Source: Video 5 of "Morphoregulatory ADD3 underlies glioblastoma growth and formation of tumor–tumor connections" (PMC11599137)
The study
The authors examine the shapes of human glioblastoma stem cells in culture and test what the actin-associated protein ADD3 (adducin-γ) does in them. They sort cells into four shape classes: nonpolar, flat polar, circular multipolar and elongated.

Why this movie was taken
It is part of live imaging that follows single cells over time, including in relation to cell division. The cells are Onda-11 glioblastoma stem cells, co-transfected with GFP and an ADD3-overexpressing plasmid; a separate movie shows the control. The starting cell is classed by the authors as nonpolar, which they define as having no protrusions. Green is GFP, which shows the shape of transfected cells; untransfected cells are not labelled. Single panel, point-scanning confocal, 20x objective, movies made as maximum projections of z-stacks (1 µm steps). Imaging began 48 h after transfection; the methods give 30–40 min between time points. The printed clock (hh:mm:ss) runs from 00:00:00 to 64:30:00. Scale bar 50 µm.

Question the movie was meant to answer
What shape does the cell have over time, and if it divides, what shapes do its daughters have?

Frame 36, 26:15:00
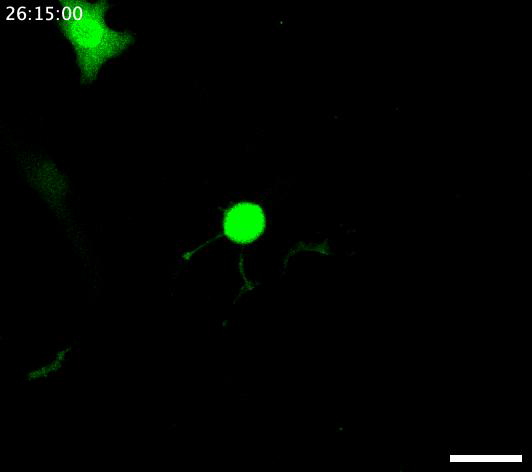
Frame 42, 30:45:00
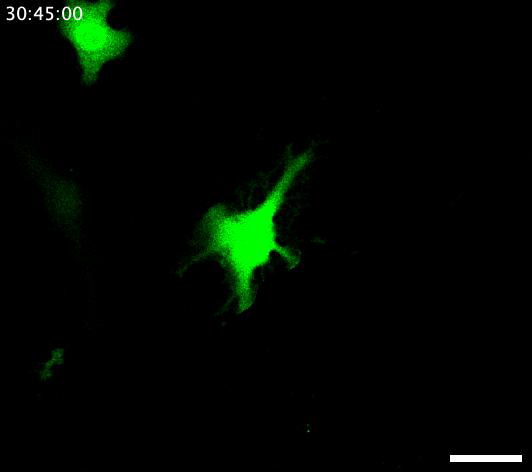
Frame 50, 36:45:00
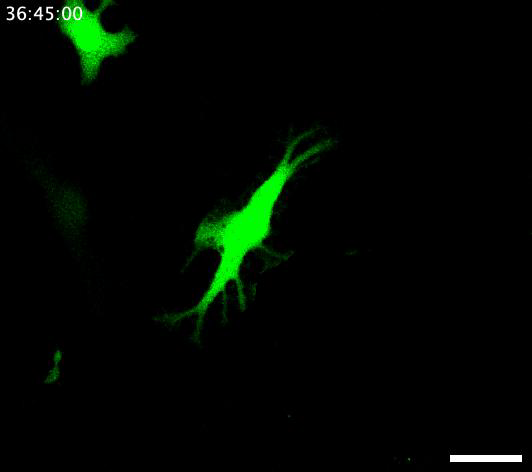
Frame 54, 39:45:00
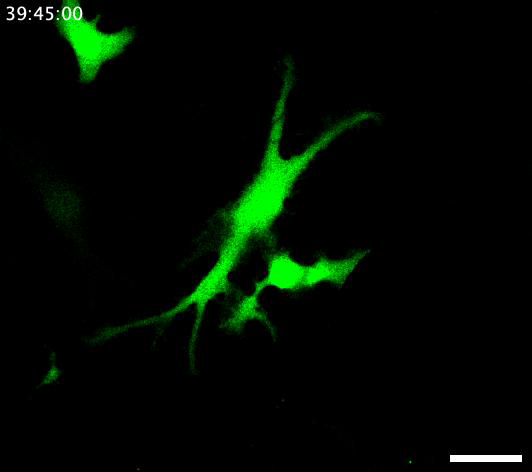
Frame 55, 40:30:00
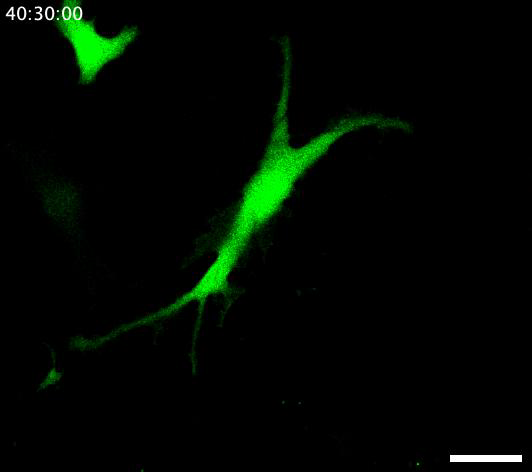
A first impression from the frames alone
A process tip is shed just before mitotic rounding and persists as a GFP-filled, shape-changing fragment for about 40 hours. Frames: the tip creeps outward while its shaft drains. The link is undetectable by 24:00, before the cell is a sphere. The fragment then shortens, changes shape and shifts only slightly, keeping GFP to the last viewed frame. The remnant of the opposite arm, by contrast, fades by 27:00. Knowledge: anucleate fragments can crawl for hours, but they lack transcription. Inference: a fragment that stays sealed for about 40 h suggests unusual stability, resupply through later contacts, or an inert fixed husk. Shedding just before mitosis may be a way to discard an arm that cannot be reeled in.

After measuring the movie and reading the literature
Shed cell tip persists, then is touched again
In one glioblastoma cell that rounded up to divide, the tip of its longest arm broke off and stayed glowing on the dish for about 15 hours, slowly changing shape, until a new arm from the divided cell reached it and a faint glowing bridge appeared between them.

This rests on one event in one cell. Nothing here tests whether the shed tip is alive, sealed or rejoined; those need dyes or photobleaching.

Before this ADD3-overexpressing glioblastoma cell divides, its longest arm thins to a thread while the tip stays stuck to the dish. The thread falls to the detection floor over frames 30-33 (21:45-24:00); a taper is still seen at frame 34 as the body rounds and is gone by frame 35. The tip is cut around mitotic entry, but 'just before rounding' is tighter than 45-minute sampling allows. The black level is clipped, so a faint tether is not excluded, though averaged frames show none.

The fragment, about 33 µm long at first, shortens and turns, and its outline changes more over hours than that of a dead neighbour, a larger and imperfect control. Its GFP jumps by about half as it becomes isolated, unexplained, then stays roughly level. Level GFP says nothing about life, as the dead neighbour's is also nearly flat for its last 11 hours.

The 40 h of sealed isolation does not hold. By frames 55-57 an arm of the divided cell has grown to the fragment, and from frame 56 (41:15) a GFP bridge joins them, intermittently: it is at zero in frame 70. Visible isolation lasts about 15 h. The fragment later jumps 12-14 px without drift, which suggests but does not prove mechanical coupling. GFP shows no step at contact and the fragment stays brighter than the arm, so open rejoining is not shown. The claimed contrast with the opposite remnant fails: it drops out at frame 37 and is back at 38.

Disposal of an unreelable arm for mitosis is weak. Of four other rounding events viewed closely, none leaves a lasting tip; only one, in control Video 1, had a comparable arm, and it was reeled in. Video 2 sheds tips with no division. An ADD3 effect cannot be judged.

In the source passages and figures opened (Fig 4, Fig S4, review history, Table S1) the fragment is not described, though a sliver at its place shows in Fig 4D. Nearest known are blebbisomes, shed by retracting cells, glioblastoma included, and active for days; mitotic rounding can sever retraction fibres. What is left as new is a single case at mitotic entry and the divided cell's contact with its own shed tip. Bleaching the fragment after the bridge forms would test rejoining.

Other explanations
1. Inert husk or debris (about 15%). For: dead debris also keeps GFP; shortening can be passive. Against: slow reshaping (0.38 at lag 10 versus 0.87), but that control is larger and saturated. Not excluded.
2. Never severed, sub-threshold tether throughout (about 10%). For: clipped black level, frame 34 taper. Against: nothing in averaged frames; the tip stays put while the body rounds, divides and respreads.
About 5% is left for others. Cross-cutting questions:
3. Cytoplasmic rejoining after contact (about 20%). For: GFP bridge from frame 56; the jumps at frames 77-85. Against: no GFP step at contact, fragment stays about 100 counts beside about 40 in the arm, bridge 0 at frame 70; thickness confounds this. Adhesion or overlap is simpler.
4. Shedding as a mitosis-specific disposal of an unreelable arm (about 7%). Against: 1 of 2 comparable arms shed at rounding; V2 sheds in interphase.
5. ADD3 effect: cannot tell. Shedding seen in 2 of 3 overexpression movies (V5, V2, not V4) and 0 of 2 controls (V1, V3); far too few, and arm lengths are not matched.

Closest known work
Nearest: PMC11906356 (blebbisomes, Nat Cell Biol 2025), passages opened, a check. Same: single retraction, part left attached, connecting nanotube severed, no nucleus, interacting for days, human glioblastoma cells included. Differs: blebbing and motile, up to 20 µm, migration rather than mitotic entry. What is left as new: one case at mitotic entry, and contact by the divided cell's own new arm; neither was in the passages read.
PMC7614879 (Ras and mitotic rounding), passages opened, a check: rounding force severs retraction fibres; daughters normally respread into the mother's footprint. Differs: thin fibres, no large long-lived tip in passages read.
PMC12341899 (enucleated amoebae), passages opened, a check: anucleate cytoplasm can live up to about 2 weeks; different organism and scale.
PMC11473597 (migrasome review), listing only, a check: vesicles on retraction fibres; smaller.
PMC12916726, PMC9103681 (glioblastoma microtubes), listing only, a check: no shedding in the openings.

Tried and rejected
Stage drift as the cause of the late jumps: rejected, fiducial 0.3 px or less per frame. Repeated frames: none found. Hidden tether in averaged frames: none, limited by black clipping. GFP rise as a resupply test: no step at contact, but the sum is threshold-dependent and jumped at frame 35. Small dead specks as a shape control: too noisy. An isolated V1 speck as a second long-lived fragment: not continuous, dropped. Frames where arm and fragment merge in the segmentation (65, 89, 90) not used. The arm following the mother's old track was judged by eye, not measured.

